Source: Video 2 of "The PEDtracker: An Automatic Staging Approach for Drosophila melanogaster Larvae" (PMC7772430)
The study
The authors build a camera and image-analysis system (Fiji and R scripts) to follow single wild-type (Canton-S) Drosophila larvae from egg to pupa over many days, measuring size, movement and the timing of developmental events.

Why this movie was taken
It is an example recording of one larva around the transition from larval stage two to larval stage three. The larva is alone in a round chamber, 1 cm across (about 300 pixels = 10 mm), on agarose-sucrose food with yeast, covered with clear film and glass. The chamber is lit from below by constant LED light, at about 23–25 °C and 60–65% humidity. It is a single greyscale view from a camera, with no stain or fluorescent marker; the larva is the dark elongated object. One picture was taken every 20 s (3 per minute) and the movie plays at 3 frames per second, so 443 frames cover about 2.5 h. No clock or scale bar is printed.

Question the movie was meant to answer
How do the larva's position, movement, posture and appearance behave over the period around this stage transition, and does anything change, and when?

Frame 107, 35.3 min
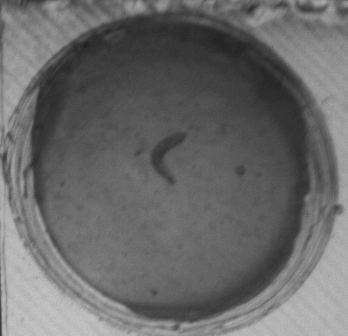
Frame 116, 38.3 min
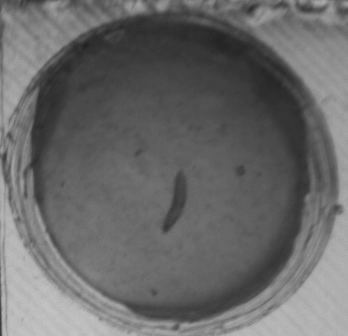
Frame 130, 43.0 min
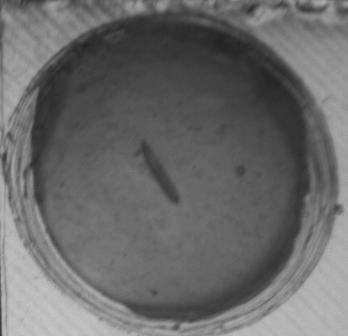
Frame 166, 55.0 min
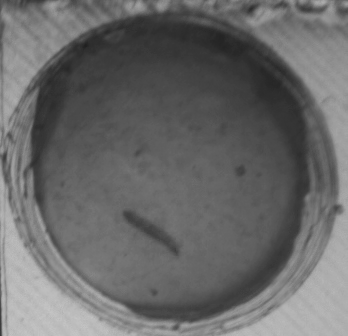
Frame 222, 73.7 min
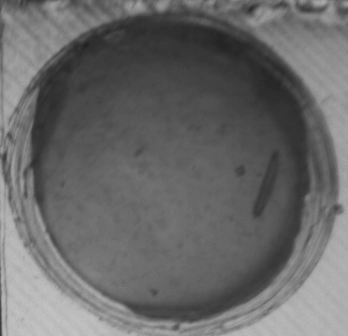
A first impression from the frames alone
The larva's hardest travel of the recording switches to near-stillness within a minute or so, about 53 min before the probable moult. Seen: after mixed local search the larva crosses and recrosses the chamber at 49-55.7 min, about 30 mm of path, then stops at the side wall and barely shifts. It does not slow down gradually. Established: larvae generally reduce feeding and crawling before a moult. Inference: the background does not predict a burst beforehand. It could be a search for a moulting site, a hormone-driven rise in arousal, or a chance long run. The stop itself looks like a state switch and might serve as an automatic staging landmark.

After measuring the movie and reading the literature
Fly larva sprints, then freezes before moulting
About an hour before its probable moult, this fly larva raced around its dish for about seven minutes and stopped almost at once; something similar came before the moult in the one other movie, but only 6 of 18 moults plotted in the paper clearly show it.

The decisive test, many larvae aligned to their moult and compared with matched intermoult periods, cannot be run here. There are two movies, probably of one animal, and the printed traces that come closest to such a test do not support a general rule: only 6 of 18 moults show the pattern clearly (by eye).

What this movie shows is nevertheless real. For 49 min the larva crept about the food (median 0.17 mm per 20 s frame). From 49.0 to 55.7 min it crossed the dish repeatedly and covered 31.4 mm, more than double any earlier window of that length. At the side wall it stopped: 2.54 mm in one interval, 0.01 mm in the next. Nothing else in the movie matches this fall: 24.1 mm against at most 7.7 mm at 221 other active times. Brightness and position were steady. The rest is imperfect, since the larva turned along the wall for several minutes and shifted a few times later, with the longest still runs from frame 194. It left around frames 330-334, 54-55 min after the stop, and a dark deposit stayed where its tip had lain. The moult is inferred from this.

Video 1, the moult before in the same chamber, repeats the sequence less cleanly. A 27 mm burst ends at the same wall, but settling takes longer, later bouts are bigger, and a drop nearly as large follows the moult.

The source paper already plots this event: Supplementary Figure 9, bottom left, matches my track peak for peak. Its text reports low activity during moults and, in the passages read, never mentions a preceding burst. Non-moulting larvae make bouts just as large, and several moulting larvae slow gradually.

The most likely reading (about 65%) is that feeding and roaming alternate, and moult rest began here as a roaming bout ended. A programmed final roam remains possible (about 25%). Worm locomotion neurons activate just before sleep bouts and help trigger them, and moth larvae wander before the pupal moult, but neither concerns fly larval moults. Search for a site is weak, since the larva had stayed at that wall earlier without moulting. Hormones are untested.

The stop is a sharp landmark in one of two movies. The authors' trace for Video 1 appears to omit frames in which the larva was lost, so any aligned analysis should use raw time. The observation stands, its generality is unproven, and the data are already in print.

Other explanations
1. A programmed last roaming episode before moult rest, e.g. site search or hormone-driven arousal (about 25%, inferred; no hormone, neuron or site preference measured). For: 2 of 2 movies, plus Supp. Fig. 7 panels 4, 6, 9 and Supp. Fig. 9 panel 9. Against: about 12 of 18 traces lack a clear case. Both rests begin at the same wall, but the larva also stayed there at 17-25 min with no moult, so the site is not moult-specific.
2. An individual habit (about 8%, inferred). For: both movies share a chamber; panel 9 is clear in both figures, if panel order follows individuals, which is unproven. Against: at most two moults per larva.
3. External disturbance (about 2%). Against: brightness flat and drift 0 px around both bursts. Vibration and temperature are not recorded, so not excluded.
4. Tracking or splice artefact (under 1%). Against: visible in raw frames; the authors' own trace agrees peak for peak.

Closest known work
NEAREST, PMC7772430 (source; opened): plots this very event and reports moult low activity. Left as new: only the remark that a burst ends sharply at rest onset, in 2 of 2 movies and 6 of 18 traces.
PMC5834245 (LarvaLodge; opened in passages): individual L2 larvae recorded to the second moult, activity and quiescence. Passages read describe no burst; its heat map was not viewed.
PMC3699835 (C. elegans; opened in passages): abrupt switching between active and quiet wakefulness outside lethargus. Similar bouts, different animal.
PMC7053779 (C. elegans; opened in passages): locomotion neurons PVC and RIM activate before sleep bouts and help switch on sleep. Loose parallel, seconds not minutes.
PMC8950211 (diamondback moth; opened in passages): wandering precedes the pupal moult; the passages on larval moults describe head-capsule slip and relative quiescence.
Others were seen only as search results; ten searches cannot exclude older, closed literature.

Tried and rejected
The first track of Video 1 jumped onto a fixed mark near (36,181), giving false 6-9 mm steps; discarded and re-tracked with that mark excluded and a continuity cost. 19 frames are still missing and rim positions are uncertain. Supplementary panels could not be digitised, as figures are not in the sandbox, so the 6-of-18 tally is by eye and not blinded. 'Largest bout' as a rule was rejected: post-moult bouts exceed it in Video 1. 'Sharp stop' as a unique landmark was weakened: frame 444 of Video 1 shows nearly as large a drop. Site choice was weakened by the earlier stay at the same wall. My first draft said illumination was stable without having measured it for this movie; it is now measured.

